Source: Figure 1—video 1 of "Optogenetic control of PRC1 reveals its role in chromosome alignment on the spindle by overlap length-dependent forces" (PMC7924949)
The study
The authors build a light-controlled tool to act on PRC1 in living human cells during metaphase, and test what PRC1 and the microtubule bundles it crosslinks do in the spindle.

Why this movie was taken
It tests the tool itself. A live U2OS cell in metaphase stably expresses CENP-A-GFP (cyan, kinetochores). Endogenous PRC1 was depleted by siRNA and replaced with opto-PRC1 (magenta; PRC1 fused to tgRFPt and SspB). The cell also carries unlabelled iLID-CAAX, anchored at the cell membrane; blue light changes its shape so that it can bind SspB. The protocol is about 20 min of blue light (488 nm, pulsed every 10 s), then about 10 min without it. Single panel; the corresponding stills are maximum projections of three planes. Clock in min:s, 00:00 to 30:50; the "Dark"/"Light" label gives the blue-light state. In the matching stills, kinetochores are shown only in the first and last frames. Scale bar 2 µm.

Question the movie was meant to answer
Where is opto-PRC1 in the cell over time, and does its distribution depend on blue light being on or off?

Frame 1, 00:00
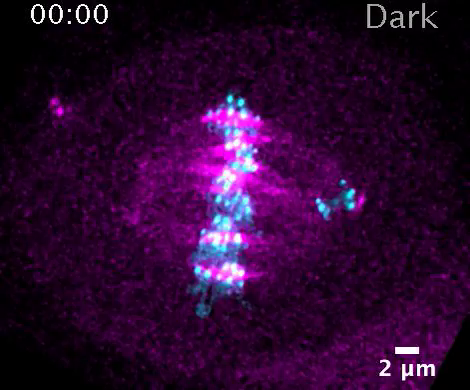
The metaphase spindle holds sister kinetochores between opposite poles. Besides the kinetochore fibres, it contains bridging fibres, bundles that run past the centromeres and link sister fibres. Other work shows that PRC1 crosslinks antiparallel microtubules in these bundles, where the two half-spindles overlap, and that it exchanges continually with a cytosolic pool. The tool exploits that exchange. In the dark, membrane-anchored iLID hides its SspB-binding peptide; blue light exposes it, so any opto-PRC1 that unbinds could be captured at the cortex. The test is whether this drains the spindle, and whether PRC1 returns once iLID relaxes in the dark.

The cell is now in its starting, uncaptured state. Opto-PRC1 forms several discrete streaks along the spindle axis, crossing the plate among the CENP-A-marked kinetochores, as expected for replacement protein that still recognises antiparallel overlaps. A weak cytoplasmic haze is probably the soluble pool, and no rim marks the cell membrane. Most kinetochores are aligned at the plate, but a small CENP-A-positive group lies well off it toward one pole, probably uncongressed chromosomes; one frame cannot say whether PRC1 replacement contributed. The isolated opto-PRC1 spots away from the spindle are of unknown nature, possibly aggregates.

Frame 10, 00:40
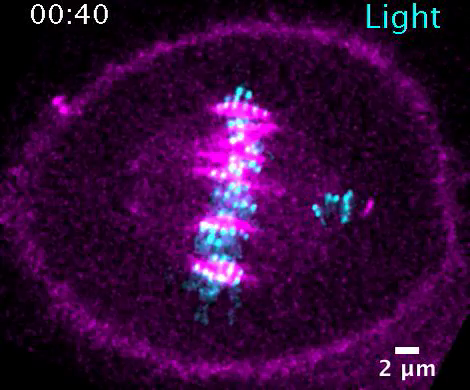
Blue light has switched the membrane into a trap for opto-PRC1, and the first visible losses are in the weakly labelled parts of the spindle. The cell outline, unmarked in the dark, carries a faint opto-PRC1 rim by 00:10 that strengthens over the next 20–30 s all around the cell, as expected if iLID-CAAX exposes its peptide along the whole membrane. Freely diffusing protein is probably caught first, yet the cytoplasm between spindle and rim does not visibly dim, so what the trap takes may be replaced from the spindle. The haze over the half-spindles, brighter than the cytoplasm at 00:00, does thin by 00:40, as loosely bound protein would; bleaching could contribute to that loss, but not to the rim.

The streaks crossing the plate remain bright, so the bundles have not visibly been drained. Opto-PRC1 on antiparallel overlaps probably has to unbind, and escape rebinding, before it can be captured.

Kinetochores stay aligned, and the off-plate group rearranges without joining them. The rim now shows that the isolated spot on the far side lies at the cell edge, though it predates the light and so is not a product of capture.

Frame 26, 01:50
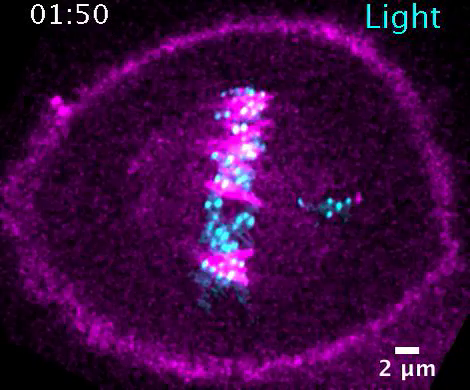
The membrane trap keeps filling while the bridging bundles yield little so far. The opto-PRC1 rim is brighter and more continuous than at 00:40, so unbound iLID sites are still capturing protein. The cytoplasm outside the spindle does not dim to match, so part of this gain probably comes from opto-PRC1 leaving microtubules.

The spindle gives only a hint of that loss: the area of bright opto-PRC1 signal is about a fifth smaller than at 00:40. The streaks among the upper kinetochores have lost much of their faint poleward fringe, leaving shorter, compact segments at the plate. Protein on the overlap margins may be leaving first, but bundles shifting in the three imaged planes could look similar, and near-saturated signal in the cores could hide partial loss.

Kinetochores stay at the plate, so alignment tolerates this early redistribution. The off-plate CENP-A group draws out into a row along the spindle axis, its leading kinetochore slightly nearer the plate, without joining it. The small opto-PRC1 spot on its poleward side shrinks and dims; whether it is a minor bundle or an aggregate remains unclear.

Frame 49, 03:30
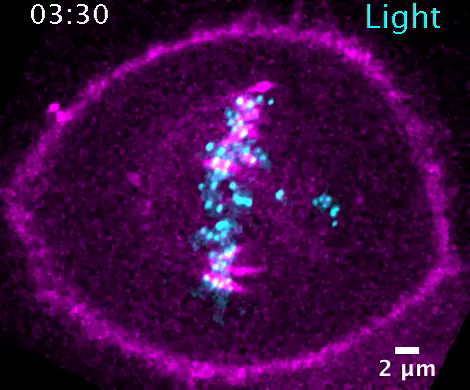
The bridging bundles are now visibly giving up opto-PRC1, so the membrane trap has begun to drain the spindle itself: the area of bright spindle signal is about half its 00:40 value. The broad blocks of signal among the upper kinetochores break into thinner, separate segments, and the long streak at mid-plate, about 5 µm at 02:30, is down to about 3.5 µm but still bright. Loss is uneven. A bright streak becomes prominent at the plate's outer end, and a thin one in the lower group projects poleward of the kinetochores. These overlaps may hold more PRC1 or release it more slowly, though movement through the three imaged planes could contribute. The rim and the isolated spot at the cell edge stay bright, so general bleaching is an unlikely sole cause. The rim gains little, perhaps because the released protein spreads over a large membrane.

The leading off-plate kinetochore signal separates from its group and moves nearly 2 µm toward the plate, consistent with congression continuing as PRC1 leaves; the others lag. The small opto-PRC1 spot beside them has almost vanished, which fits an exchangeable pool better than a stable aggregate.

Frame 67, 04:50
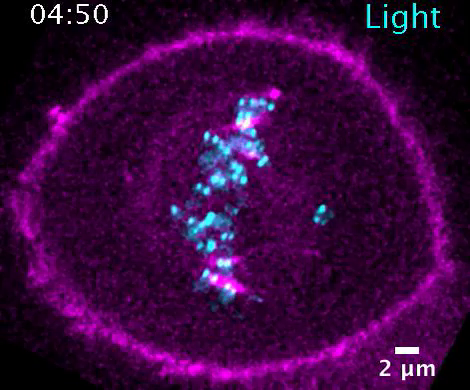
The bridging bundles keep losing opto-PRC1, now unevenly along the plate. The bright block across the upper-middle kinetochores is present at 03:50 but largely gone by 04:10, leaving CENP-A signals with little PRC1 between them. The outermost streak retracts over the whole interval to a compact spot, and the poleward-projecting streak in the lower group is lost. Gradual shortening fits unbinding and membrane capture; the abrupt loss may also include bundles leaving the imaged planes, since nearby kinetochores rearrange too. The rim remains strong, so the trap is still holding protein.

The leading off-plate kinetochores, resolved as a probable sister pair, reach the plate edge by about 04:30, so congression of this chromosome was completed despite a partly drained spindle. The rest of the group stays off-plate. Meanwhile one kinetochore signal protrudes from the opposite side of the plate, and the row becomes less straight. Whether this reflects weakened bridging or ordinary metaphase movement is unclear.

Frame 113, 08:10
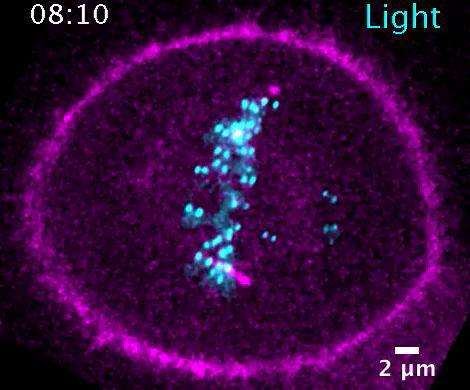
The spindle keeps yielding opto-PRC1 to the membrane, and most bridging bundles in view are now depleted. Of the two lower streaks, the one nearer mid-plate goes by about 05:20. The short segments among the upper kinetochores last to about 07:00, then largely disappear by 08:10, although a short overlap remains beneath the CENP-A signals there. Two other structures persist: a spot about 1 µm across at the plate's outer end, and a streak in the lower group that runs from under its kinetochores toward one pole. The streak has not shortened; it is still about 4.5 µm long, close to the antiparallel overlaps measured in HeLa metaphase spindles (PMC4728446), so it is more likely an unusually stable overlap than an aggregate. The spot could be either.

The plate bows toward one pole at mid-length around 05:50, then partly straightens. Many sister pairs still lie along the spindle axis, so biorientation probably survives PRC1 loss. The off-plate group splits into two pairs about 3 µm apart. Another pair becomes visible beside the plate from about 06:30, and a lone signal appears transiently toward the opposite pole. Chromosome movement and passage through the imaged planes cannot be separated here.

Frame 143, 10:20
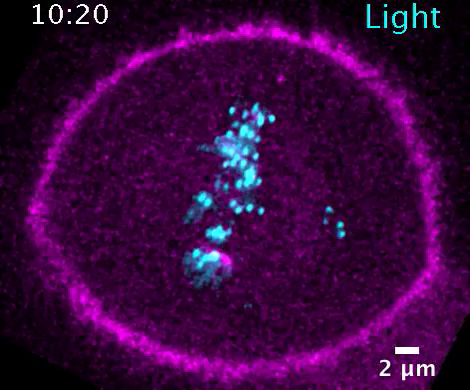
Opto-PRC1 removal is nearing its limit: few bundles still have protein to lose, and the membrane keeps what it has captured. The rim stays strong throughout. The short overlap left among the upper kinetochores fades almost completely. The spot at the plate's outer end dims and shifts about 1 µm farther out, so it is not firmly tied to those kinetochores. The lower streak shortens from about 4.5 to 3 µm and moves with its kinetochores, which overlie most of it by 10:20. Its slow shrinkage favours an exchanging, unusually stable overlap over an inert aggregate, though tilting could foreshorten it.

The lower plate becomes patchier, with gaps between kinetochore clusters by 10:20. Weakened bridging may loosen their arrangement, but chromosomes leaving the imaged planes could also open gaps. The two off-plate pairs draw closer together without congressing, and the pair beside the plate is gone by 08:30, its fate unresolved. No sister separation toward opposite poles is visible.

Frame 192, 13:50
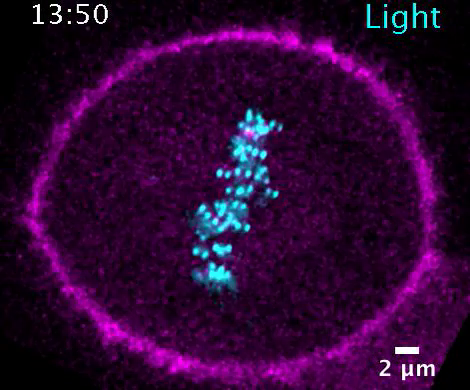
The spindle gives up its last prominent opto-PRC1 overlaps while the membrane goes on holding the captured protein. The lower streak stays 2–3 µm long among its kinetochores, aligned with the spindle axis as a bundle would be, until about 11:30, then fades within about 30 s. As its last faint trace disappears at 12:00, a compact focus shows up abruptly about 2 µm away on the opposite side of those kinetochores. It is probably another overlap moving into the imaged planes; it stays bright to about 13:20 and is gone by 13:40. The free spot beyond the plate's outer end disappears too. A weak focus among the outermost kinetochores, visible on and off from about 10:40, remains, so removal is not quite complete.

Kinetochores stay aligned. The displaced lower cluster rejoins the plate by about 12:40, and the gap beside it closes, so this disorder was reversible without PRC1 return. Several CENP-A signals form rows along the spindle axis, consistent with bioriented sisters. The off-plate pairs fade in place rather than congressing, probably by leaving the imaged planes.

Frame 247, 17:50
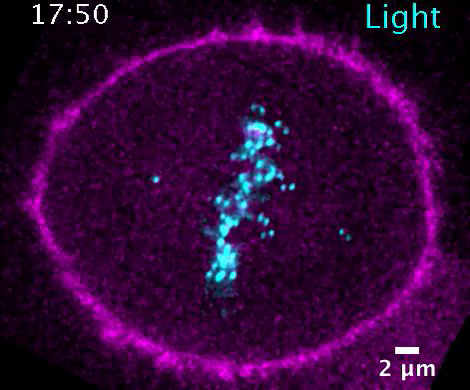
The cell has settled into a sustained captured state: the membrane holds opto-PRC1 while the spindle stays almost empty. The strong rim includes short outward projections, probably thin membrane extensions carrying iLID-CAAX. The weak focus among the outermost kinetochores fluctuates, brightening near 14:30, but persists, so a small retained fraction probably remains.

Alignment loosens locally without collapsing. From 15:40, two probable sister pairs stand out beside mid-plate and become more isolated as neighbouring kinetochores shift away; another pair stays farther along the same side. Weaker bridging could reduce centring, though ordinary chromosome movement and three-plane sampling remain alternatives. Meanwhile the lower plate narrows and its gaps close. No sister separation indicates anaphase.

Far-off CENP-A-GFP signals appear on both sides, one intermittently and the other resolving into two close spots by 17:50. They lie nearly opposite each other along the spindle axis, so they may be uncongressed centromeres or nonspecific GFP signal at the poles; reappearance probably reflects focus.

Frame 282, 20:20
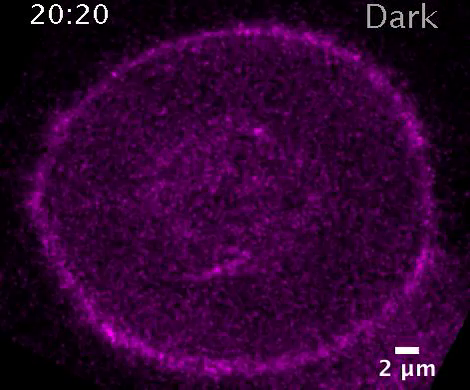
The membrane trap is releasing opto-PRC1 after the switch to dark. At 20:00 the rim is still nearly at full strength, but by 20:20 its contrast with the cytoplasm has more than halved, while faint haze rises inside the cell. These opposite changes suggest release into the cytoplasm rather than bleaching alone, as expected when iLID refolds over its peptide within tens of seconds.

The spindle was not wholly empty before release. A faint opto-PRC1 streak lies beneath the lower CENP-A signals from about 18:40, still under light, and the first dark image at 20:00 shows it about 4 µm long along the spindle axis. It may be a retained bundle or one that moved into the imaged planes. By 20:20 it is brighter and about 5 µm long, so some released protein has probably already rebound it. The upper focus matches the retained focus, now without overlying CENP-A signal, so it need not be new.

CENP-A-GFP disappears because it is not excited without 488 nm light; the chromosomes have not left. Before the switch, the plate became more zigzag, with a clear gap below the upper cluster, but sisters had not separated. The second far-off signal briefly resolved into two spots, compatible with sister centromeres or paired centrioles.

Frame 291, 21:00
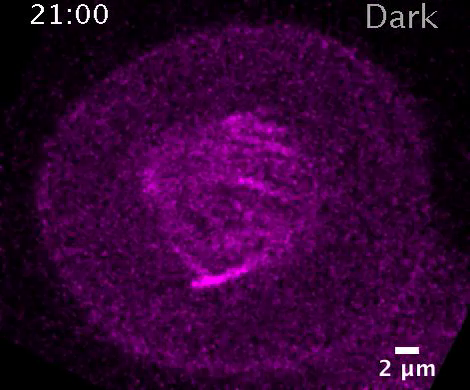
Opto-PRC1 is now returning to the spindle on a large scale, and much faster than it left. The membrane rim fades steadily and is only faint patches by 21:00, so most iLID has probably let go within about a minute of darkness. Spindle signal passes the halfway mark of its drained state toward refilling within about a minute, whereas draining took roughly three minutes to halve it. Slow unbinding alone may not explain that difference: in RPE1 cells about half of metaphase PRC1 exchanges with a recovery time of 6 s (PMC8500333). Rebinding before reaching the membrane, or a slowly exchanging fraction, could have delayed draining; refilling needs only iLID relaxation, diffusion and binding.

The returning protein first outlines the spindle diffusely, by 20:30–20:40, then concentrates into streaks. Several parallel ones appear in the upper spindle and one near mid-spindle by 20:50. This order fits weak, transient binding along many microtubules followed by enrichment at antiparallel overlaps, PRC1's preferred site. The lower streak brightens and grows from about 5 to 6 µm, suggesting a bundle being reloaded rather than built anew. Overlaps probably survived depletion or reform quickly.

A weaker patch toward one spindle end and a faint line angled from the lower streak suggest that some protein also occupies microtubules outside the central overlaps. Without CENP-A-GFP, any effect on chromosome alignment cannot be judged.

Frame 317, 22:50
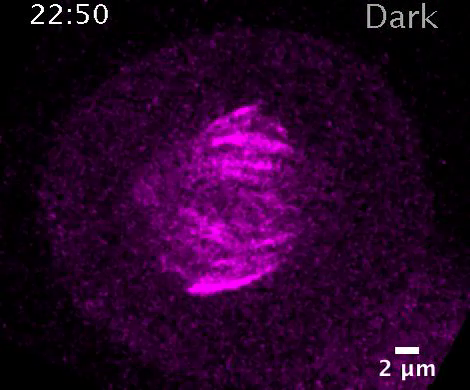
The spindle's bridging bundles are now being reloaded with opto-PRC1 across most of its width, so capture had left the spindle able to bind it again. The last membrane rim blends into the cytoplasm by about 21:20, and the cytoplasm dims while bundles brighten, suggesting that binding is drawing down the released soluble pool. Bleaching alone would not brighten the spindle.

Reloading is uneven. The outer bundles lead: an oblique streak appears at the upper edge by 21:40, an arched bundle beneath it strengthens by 22:10, and the lower streak thickens and lengthens, reaching 8–9 µm around 22:00 before settling near 7 µm. Shorter parallel segments follow by 22:50, while the mid-spindle streak weakens, perhaps by leaving the imaged planes. The bundles' outward bowing is typical of metaphase spindles.

The patch near one spindle end fades as the central bundles fill, supporting the idea of weak early binding followed by enrichment at antiparallel overlaps. Longer streaks could reflect longer overlaps or simply more complete labelling of existing ones.

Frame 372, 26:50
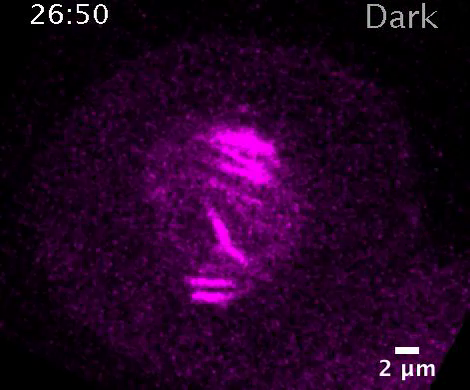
The bridging bundles are now concentrating opto-PRC1 into compact segments. The spindle's diffuse signal fades while bundle cores brighten, and no membrane rim returns. The lower streak, about 7 µm long at 22:50, resolves into parallel bundles from 23:30; by 26:50 the remaining pair is about 4 µm long. This fits loss of flanking protein and retention at antiparallel overlaps, so part of the earlier lengthening was probably binding beyond the overlap cores. Overlap shortening or tilt out of the imaged planes could also contribute.

The bundles also reorganise. The upper ones tilt and crowd together, and an oblique bundle near mid-spindle, distinct from 24:10, steepens and becomes isolated as its neighbours fade after 24:50. The lower pair stays nearly axial, so rotation of a rigid spindle cannot explain all of this; spindle twist or chromosome movement might.

Refilling is therefore strong, but the starting arrangement is not exactly restored. PRC1 also concentrates at the midzone in anaphase, and without CENP-A-GFP that onset cannot be excluded.

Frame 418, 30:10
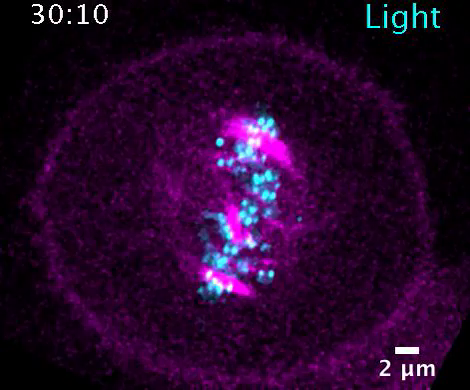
The cell is still in metaphase, and renewed blue light has re-armed the membrane trap. When CENP-A-GFP is excited again at 30:00, kinetochores form one irregular plate with several close sister pairs along the spindle axis, so the anaphase onset left open at 26:50 has not happened. No rim is present in that first lit image, but by 30:10 a faint opto-PRC1 rim surrounds the cell, which shows that iLID-CAAX can be reactivated. The bundles stay bright and the cytoplasm shows no clear dimming, so the amount captured in these first seconds is probably small.

Before that, in the dark, the reloaded bundles kept coalescing. The lower pair appears as one streak by about 27:20, then tilts; the upper group merges into a thick oblique bundle by about 28:10. The mid-spindle bundle shortens from about 6 to 4.5 µm and turns almost parallel to the plate, which is unusual for a bridging fibre. Much of the plate between them has little PRC1. Crosslinking may be zippering neighbouring overlaps together, though projection and spindle twist could contribute. Recovery is therefore strong in amount but not in arrangement.

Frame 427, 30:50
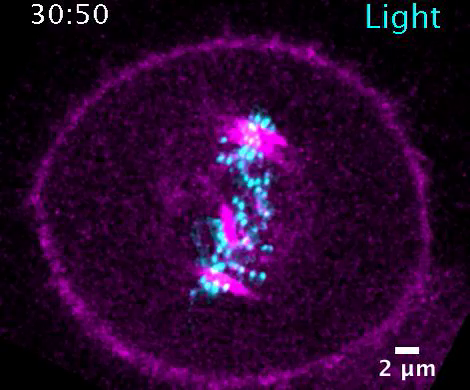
The membrane trap is filling for a second time, so the capture machinery still works after a full light-dark cycle. The opto-PRC1 rim strengthens steadily into a sharp, continuous outline around the cell within 40 s. The faint signal in one half-spindle dims, but the other half-spindle and the cytoplasm show no clear change. As in the first round, the rim grows before the soluble pool or the bundles visibly run down; loosely bound spindle protein may again be an early source.

The three bright bundles still hold most of their protein. The upper one loses its long oblique tail and becomes broader and frayed, shortening from about 7 to 5.5 µm, which could be early loss from its margins or bundles shifting in projection. The mid-spindle bundle stays nearly parallel to the plate.

CENP-A-marked kinetochores remain in one plate, thinner at mid-length, with no sister separation, so metaphase persists. Opto-PRC1 distribution therefore depends on light and is reversible, but the movie ends before the bundles could be expected to drain again.

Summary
PRC1 crosslinks antiparallel microtubules in the bridging fibres of the metaphase spindle and exchanges with a soluble pool. Light-activated iLID at the membrane captures opto-PRC1 through SspB, so membrane and microtubules compete for the same protein. In the dark (00:00), opto-PRC1 forms streaks across the plate. Under blue light a rim appears by 00:10 while the haze over the half-spindles thins; the cytoplasm does not visibly dim at first, perhaps because protein leaving the spindle replaces what is caught. The bundles drain more slowly: bright spindle signal is halved by about 03:30, most bundles in view are depleted by 08:10, and only a weak focus is left at 13:50, persisting at 17:50, with a faint lower streak from about 18:40. The plate becomes irregular, kinetochore scatter about a straight line rising from about 1.2 to 1.5 µm, but sisters do not separate. After the light goes off at 20:00, the rim is weaker by 20:20 and nearly gone by 21:00, as protein refills the spindle first diffusely and then as bundles (22:50). The bundles later become fewer and more compact. Renewed light rebuilds the rim by 30:10–30:50, with CENP-A-marked kinetochores still in one plate.

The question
Opto-PRC1 sits on spindle bundles and in the cytoplasm in the dark, and mainly at the cell membrane under sustained light. The movie answers this clearly for this cell. Frames 00:00, 04:50 and 13:50 show spindle loss with membrane gain; 20:20–22:50 show the reverse; 30:10–30:50 show the membrane responding again. Opposite changes in two compartments argue against bleaching or focus as the sole cause. The answer is partial on amounts: three planes and saturated bundles prevent estimates of residual or recovered protein, and the second exposure ends before draining. Kinetochore effects cannot be attributed to PRC1 loss without control cells.

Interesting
1. Draining is slow and uneven. One lower streak lasts until about 11:50 and a nearby focus until about 13:30, while most bundles are depleted by 08:10. In RPE1 cells metaphase PRC1 recovers after bleaching in about 6 s, but only about half of it (PMC8500333), so rebinding or a slowly exchanging fraction may hold protein in some overlaps. Confidence is moderate, because bundles move through the planes. FRAP of individual bundles with full-volume imaging would test this.

2. Reloaded PRC1 does not restore the starting pattern. By 30:50 three thick bundles dominate, the middle one nearly parallel to the plate. PRC1 may zipper neighbouring overlaps together, or accumulate in aggregates. The change is clear, its cause uncertain. Three-dimensional imaging with labelled microtubules, against cells kept in the dark and cells with a light-insensitive tool, would separate these.

3. A probable sister pair reaches the plate by about 04:30 during draining, while the other off-plate chromosomes do not visibly congress. Full PRC1 occupancy may be unnecessary for congression. Confidence is low: one event, incomplete depletion. Tracking many uncongressed chromosomes with and without light would test it.

